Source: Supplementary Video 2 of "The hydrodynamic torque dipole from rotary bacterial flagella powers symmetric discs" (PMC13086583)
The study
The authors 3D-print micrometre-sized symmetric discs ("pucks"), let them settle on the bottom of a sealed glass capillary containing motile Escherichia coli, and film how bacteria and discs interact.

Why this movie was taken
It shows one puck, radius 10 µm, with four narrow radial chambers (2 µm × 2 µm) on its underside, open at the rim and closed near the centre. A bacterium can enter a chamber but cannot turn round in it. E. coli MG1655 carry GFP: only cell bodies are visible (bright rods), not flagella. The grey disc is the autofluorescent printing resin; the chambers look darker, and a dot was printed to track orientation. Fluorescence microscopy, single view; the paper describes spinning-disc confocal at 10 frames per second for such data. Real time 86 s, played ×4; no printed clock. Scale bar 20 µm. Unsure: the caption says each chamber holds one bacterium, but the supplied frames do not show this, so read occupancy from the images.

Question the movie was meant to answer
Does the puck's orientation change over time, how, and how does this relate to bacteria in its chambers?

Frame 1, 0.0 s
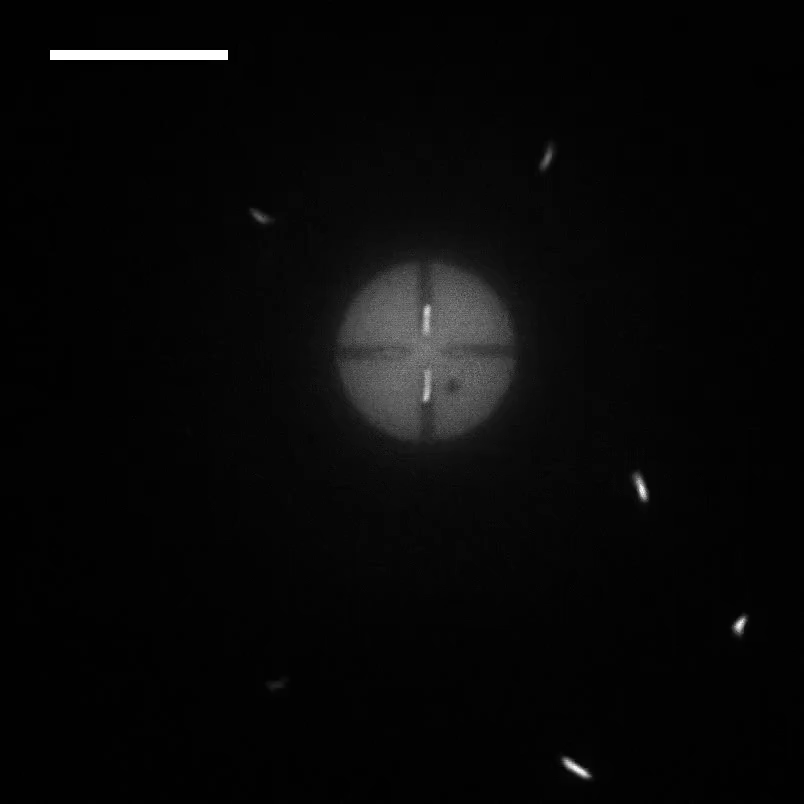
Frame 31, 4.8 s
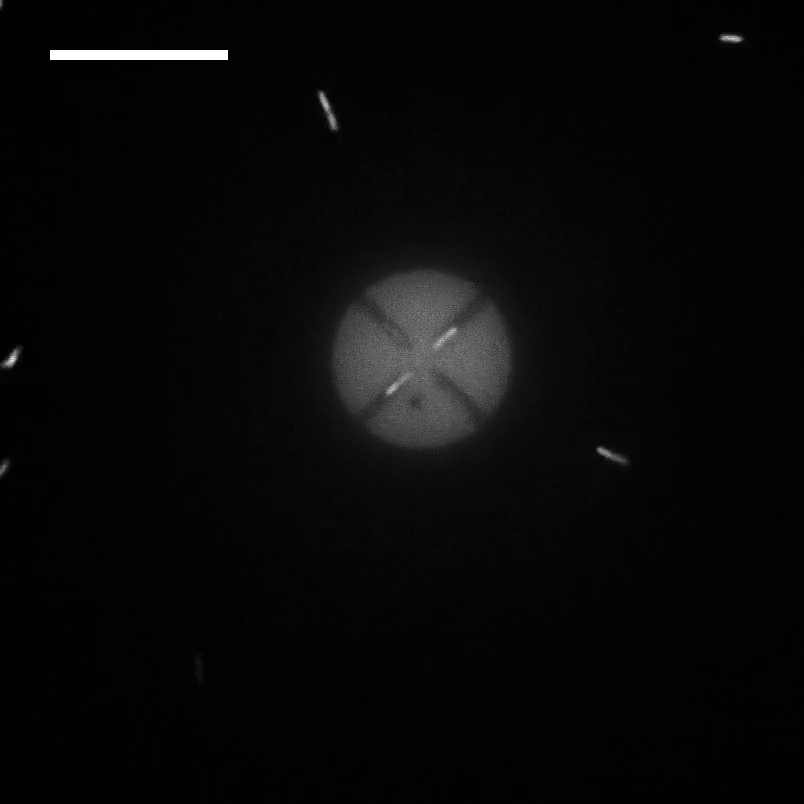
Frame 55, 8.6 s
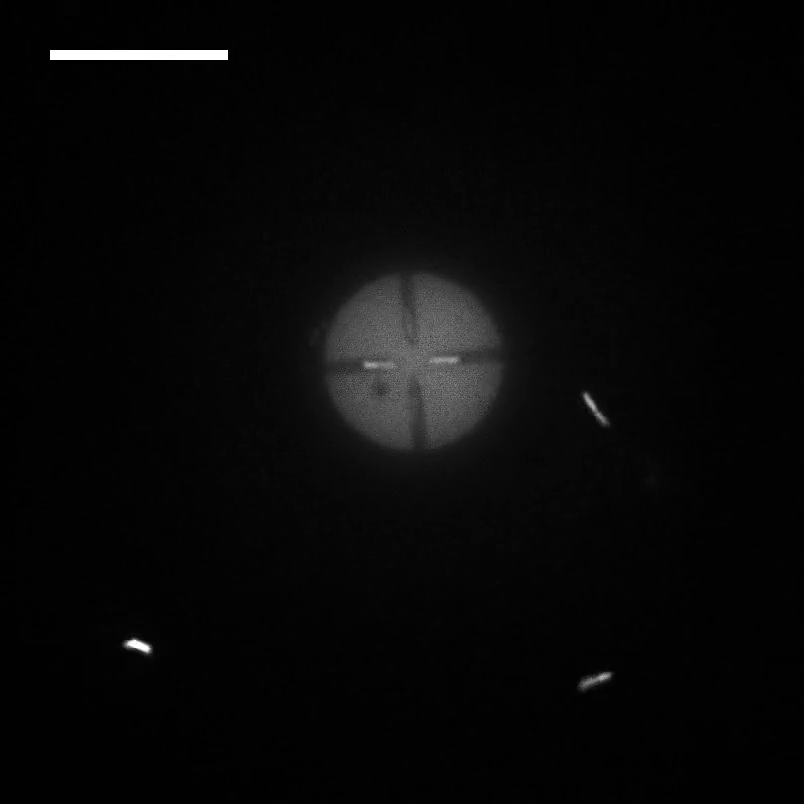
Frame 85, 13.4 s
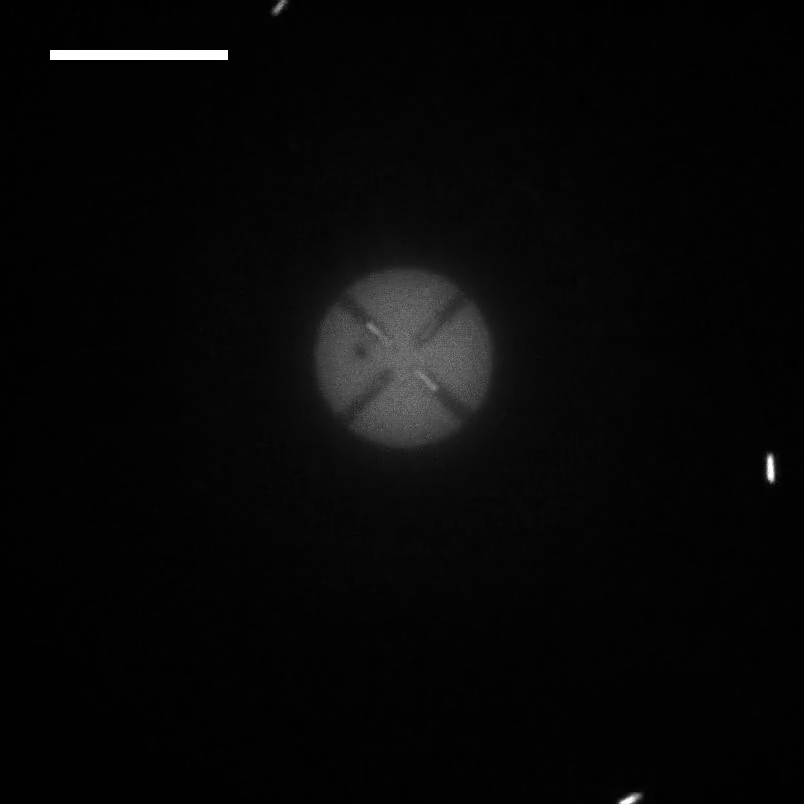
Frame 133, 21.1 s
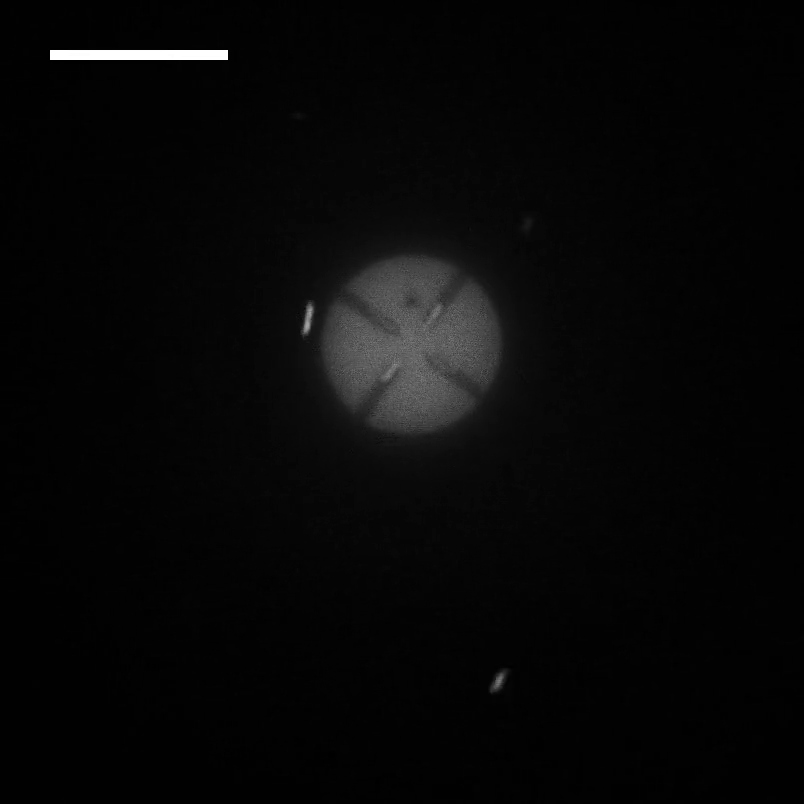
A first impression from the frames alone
The puck behaves as a circle swimmer whose push switches direction and strength. Seen: the centre drifts in clockwise loops, first a small one (about 0.25 µm/s, 0 to 28 s), then almost no displacement at about 29 to 34 s while spin continues, then a larger loop at about 0.4 to 0.6 µm/s. Drift direction stays roughly fixed relative to the dot within each phase but differs between phases. Inference: a force fixed to the puck switches between a few states as residents reseat, while torque stays comparatively steady. The pause shows that spin does not require net translation. A body-fixed tilt coupling spin to translation near the floor could mimic this.

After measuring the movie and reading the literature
Spinning discs also swim in circles
Seven of seven filmed discs with bacteria-sized chambers did not only spin but also drifted in loops, as if pushed sideways by a force turning with the disc; what makes that push change is not established.

The paper presents printed discs as spinners: trapped E. coli twist the disc clockwise. The first reader noticed that this disc also travels. That is correct. The reason for its changes of direction remains untested: flagella are unlabelled, no depth images exist, and no disc was filmed both empty and occupied.

I tracked centre and angle in every frame and rotated velocity into the disc's frame. For 26 s the disc drifts at about 0.25 µm/s in a slowly turning disc-fixed direction. At 30-34 s it nearly stops (0.04 µm/s) while still turning at 8°/s. It then drifts at 0.33-0.61 µm/s, direction steady within a few degrees for over 30 s, and swings by about 105° near 73 s. Two change points explain 86% of velocity power in the disc frame, 27% in the laboratory frame. Phase 1 is a slow turn rather than a plateau, so the exact number of states is open.

Looping with disc-fixed drift appears in 7 of 7 chambered discs: this one and all six in Video 4. Changes of drift state are clear in 4 of those six; two hold nearly one vector. One disc without chambers, in a denser bath, shows only weak, short-lived motion: its 8 s squared displacement is 17 times smaller. It also turns more slowly and is a single case. Trapped cells are the likely source (about 0.75), but I did not count occupants in Video 4.

Visible body movement is a poor predictor of velocity change (r=0.12, p=0.24). Of three large changes in this movie, one fits: near 73 s the lower cell tilts, the disc gains 0.60 µm/s perpendicular to that chamber and spin falls 4.5-5.9°/s, as losing one clockwise push there predicts. Even so, spin was already falling and another chamber changed too. One has the wrong sign for that idea, and one overlaps a focus excursion. The upper cell's moves at 40 and 43.5 s changed nothing. In Video 4 drift and spin steps go together (r=0.77) but do not align with chamber axes.

A fixed tilt remains possible (about 0.15): speed and spin correlate positively in 5 of 6 Video 4 discs. In the main movie it is disfavoured, because the brightness asymmetry does not turn with the drift.

I found no disc translation in Figs 1-4 or in the text and supplement pages I read. The nearest opened paper, PMC5493761, pins its rotor on an axis and notes that uneven loading gives a net force. What is left as new is the free, disc-fixed path and its changes. Circle swimming is therefore an expected kind of behaviour, apparently unreported for these discs.

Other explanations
For the loops:
1. Fixed puck tilt or print defect coupling spin to translation: about 0.15. For: |v| and ω correlate at 0.55, 0.81, 0.70, 0.82 and 0.13 in 5 of 6 Video 4 pucks (-0.36 in the sixth), as a fixed coupling or a shared gap height would give; 2 of 6 pucks keep nearly one direction; a steady brightness asymmetry exists in the main puck. Against: in the main movie the asymmetry stays at 78-101° while drift turns from -101° to 130° to 26°, and persists in the stall; speed is 0.04 µm/s at 8.3°/s but 0.38 at 5.7°/s. Brightness is only a proxy for tilt.
2. Collisions from bacteria outside: about 0.05 for the persistent part. Against: 1 of 1 control in a denser bath shows only weak, short-lived motion.
3. Stage drift, flow or tracking error: below 0.02. Against: laboratory-frame fits are poor in 7 of 7; Video 4 pucks loop on separate paths.
Hydrodynamic coupling between neighbouring pucks in Video 4 was not tested; it cannot explain the lone main puck.

For the changes:
4. Flagellar bundle or motor changes without body movement: about 0.45 as the usual trigger. Untestable here, flagella unlabelled. For: 0 of 2 N-body moves at 40-44 s changed direction.
5. Temporary sticking to the glass at 29-34 s: about 0.2 for the stall. For: abrupt stop and restart, spin down to 8°/s. Against: off-centre sticking would make the centre orbit the contact.
6. Refocusing: about 0.1 for restart timing. Against: no centre jump; the stall began about 2.7 s earlier.

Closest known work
Nearest opened: PMC5493761, Vizsnyiczai et al. 2017. Rotors with bacteria in printed microchambers; an axis constrains lateral motion, and small asymmetries in bacteria configuration are said to give a net force holding the rotor against the axis. Same: unbalanced net force from trapped cells. Differs: about 13.5 cells, lever arm 6 µm by design, translation blocked. Left as new: the free path of an unpinned symmetric disc, a drift vector fixed to the disc, and its changes over time.

PMC13086583 (source, opened): same pucks; reports torque and spin.

PMC4466791 and PMC6023875 (seen in search, not opened): bacteria-propelled microrobots and cargo; not printed symmetric discs with chambers as far as the openings show.

Lead from memory only: microstructures carpeted with bacteria with body-fixed force and torque; the search in a check did not find it, so novelty is not secured.

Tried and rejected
- Visible resident motion as predictor of velocity change, focus excursion excluded: r=0.12, p=0.24 overall; N 0.00, E -0.16, S 0.36 and W 0.35 (both p=0.07); control patch 0.04. The score detects the N moves seen by eye.
- Alignment of Video 4 steps with chamber axes: none.
- Lever arms at other main-movie changes, puck-level estimate: 10.1, 5.6, 9.6 and 0.7 µm, so 6.6-8.4 µm at 72-74 s is the favourable case.
- Rotating frames other than the puck's: 1.2 times the puck angle does better for a single vector (58% against 19%), 86% for two puck-frame switches.
- Tilt from interior brightness: direction fixed while drift changed; proxy only.
- Change-point number in Video 4: at the ceiling of 15 in 4 of 6 pucks and 14 in a fifth, so 'steps' may be continuous drift; low-order fits only.
- Failed runs discarded: bad template, syntax error. Final match scores at least 0.61.
- Assumptions: Video 4 time from 250 s over 1,563 frames, length from the 10 µm radius.

